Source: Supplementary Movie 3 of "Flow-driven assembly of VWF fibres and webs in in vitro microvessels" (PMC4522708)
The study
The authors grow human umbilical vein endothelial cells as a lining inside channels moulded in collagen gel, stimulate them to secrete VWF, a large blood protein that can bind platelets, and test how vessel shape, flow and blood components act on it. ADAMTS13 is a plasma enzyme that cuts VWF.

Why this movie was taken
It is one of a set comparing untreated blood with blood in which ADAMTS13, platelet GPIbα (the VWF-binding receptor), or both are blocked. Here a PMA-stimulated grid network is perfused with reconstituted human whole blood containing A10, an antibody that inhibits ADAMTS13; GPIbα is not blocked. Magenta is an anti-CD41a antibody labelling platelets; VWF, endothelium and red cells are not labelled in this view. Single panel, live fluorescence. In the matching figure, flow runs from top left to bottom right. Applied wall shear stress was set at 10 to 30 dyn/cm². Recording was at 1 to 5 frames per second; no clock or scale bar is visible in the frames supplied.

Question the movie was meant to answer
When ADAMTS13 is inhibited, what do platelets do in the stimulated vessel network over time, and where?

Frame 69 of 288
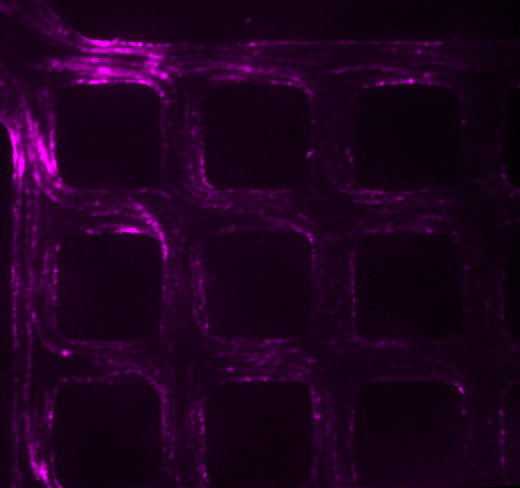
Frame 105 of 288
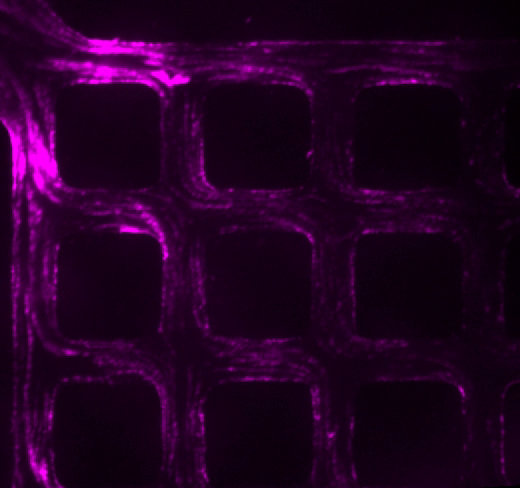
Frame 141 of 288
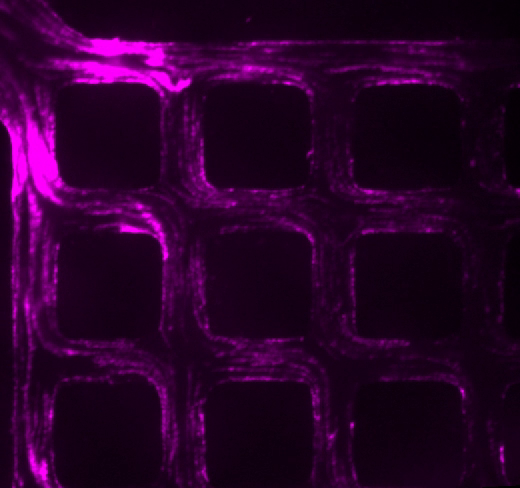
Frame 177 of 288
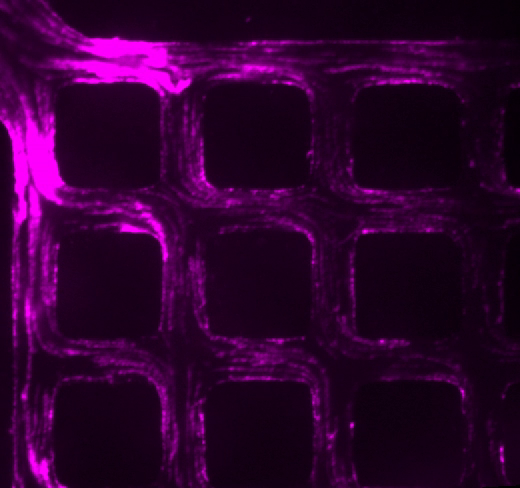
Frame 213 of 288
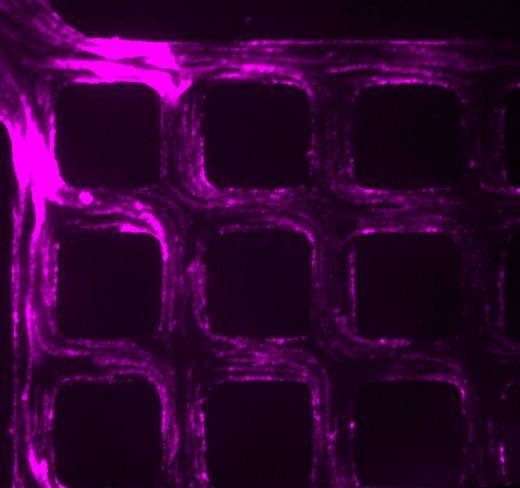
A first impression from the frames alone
Platelet rows run from one bend to the next and cross the channel diagonally, forming a staircase. The summary notes that two corners of each junction are favoured. The rows also connect those corners: they leave a bend on one wall, cross the channel obliquely and reach the bend on the opposite wall, with nested arcs through junctions. Rows that cross from wall to wall would fit VWF strands anchored at an upstream bend and draped at the next, suspended in the lumen where they meet the most platelets. The alternative is strands lying on the floor or ceiling along the local streamlines. The two readings predict different capture and different obstruction.

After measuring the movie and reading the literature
Platelet rows bend at corners, seldom cross channels
In all 12 channels measured in this movie, platelet signal moves from the wall of one bend towards the wall of the next, but in the middle of those channels the rows run along the channel and in none of the 12 is the average row direction close to a diagonal crossing.

What cannot be settled comes first: this is a single-plane movie of platelets alone, so it cannot show whether any row hangs in the lumen. The first reader's suspended-strand reading needs a z-stack with VWF and endothelium labelled, and none exists for this movie.

Two things can be measured. The first is where platelet signal lies. In 12 of 12 channels it starts nearer the wall of the upstream bend and ends nearer the wall of the downstream bend, early and late. Arcs wrap the same two corners of the junctions. The staircase is real in this movie; it is weaker in Movie 1 (9 then 8 of 12) and Movie 4 (8 of 12).

The second is which way the rows point. In mid-channel the tilt reaches 10 degrees in 0 of 12 channels, where a wall-to-wall chord would be about 22. The obliqueness is at the exits and in the junctions. The measure finds visible oblique rows in Movies 1 and 4, but test lines laid over real rows were strongly under-read, so an oblique minority may be hidden. One channel, H(1,0), holds a plausible bend-to-bend row.

A simple flow model gives rows parallel in mid-channel and turning round alternate corners, and fits junction directions better than mirrored flow (22.5 against 42.0 degrees). Several results go against it: channel entrances are flatter than predicted, some exits steeper, it has no power inside channels, a straight 45 degree line does as well in Movie 4 junctions, and its speed profile shifts less than the signal. I therefore hold flow alignment with extra capture at bends at about 70%, cause untested.

One event favours suspension, in another movie: in Movie 1 an oblique row disappears from mid-channel between frames 160 and 161, signal appears on the downstream corner and two upstream beads remain. This looks like a free span breaking, n = 1. The scan found no comparable event in 12 Movie 3 channels.

The source paper already reports both wall strands along streamlines and fibres crossing the lumen between branch corners, with yz sections, streamlines and diagonal strands, and platelet-coated diagonal strands near the outlet. What remains is a count of row position and direction in one movie. The observation is half right, the suspended reading is undecided here, and the phenomenon is known.

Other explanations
(1) Strands draped through the lumen between bends as the general case: about 20%. For: the paper's z-stacks show such VWF fibres in grids without blood; in Movie 1, one oblique row vanishes from mid-channel between frames 160 and 161, signal appears along the downstream corner, and two upstream beads stay, as a free span that broke would do (n = 1). Against: 0 of 12 mid-channel tilts here reach 10 deg. Height untested; a suspended row parallel to flow is not excluded. For single rows such as H(1,0) it is about even.
(2) Tails of inlet aggregates: about 5%; could explain H(0,0) and V(0,0) only.
(3) Moving platelets smeared during exposure: about 2%; rows persist and brighten in place.
(4) Optical or display artefact: about 3%; the shift has the handedness of flow in 12 of 12 channels.

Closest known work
PMC4522708 (source; opened): nearest. Same device; reports wall strands along streamlines and transluminal fibres joining branch corners, also platelet-coated (Supp. Fig. 3B). Left over: only the per-channel count of signal shift and tilt in this movie, a measurement and not a new phenomenon. 
PMC4904103 (opened, passages): biofilm streamers starting at corners and suspended between walls, attributed to secondary flow; different material, no platelets. 
PMC5567343, PMC12687593, PMC6053440: search results only, not opened; no comparison claimed.

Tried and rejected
Pixelwise fit inside channels: no power to separate streamline, mirror and axis. Straight-line score: misses bowed strands. A first version returned no output and was rerun. Rupture scan: lag-8 pattern correlation never below 0.85 in 12 Movie 3 channels; Movie 1 drops to 0.58 in H(1,0), a break seen by eye, and 0.37 in V(1,0), where the thick row shortened and shifted downstream between the frames viewed (143 and 159). The scan starts at frame 60 and would miss small events. Height from focus: not attempted, no optical calibration.

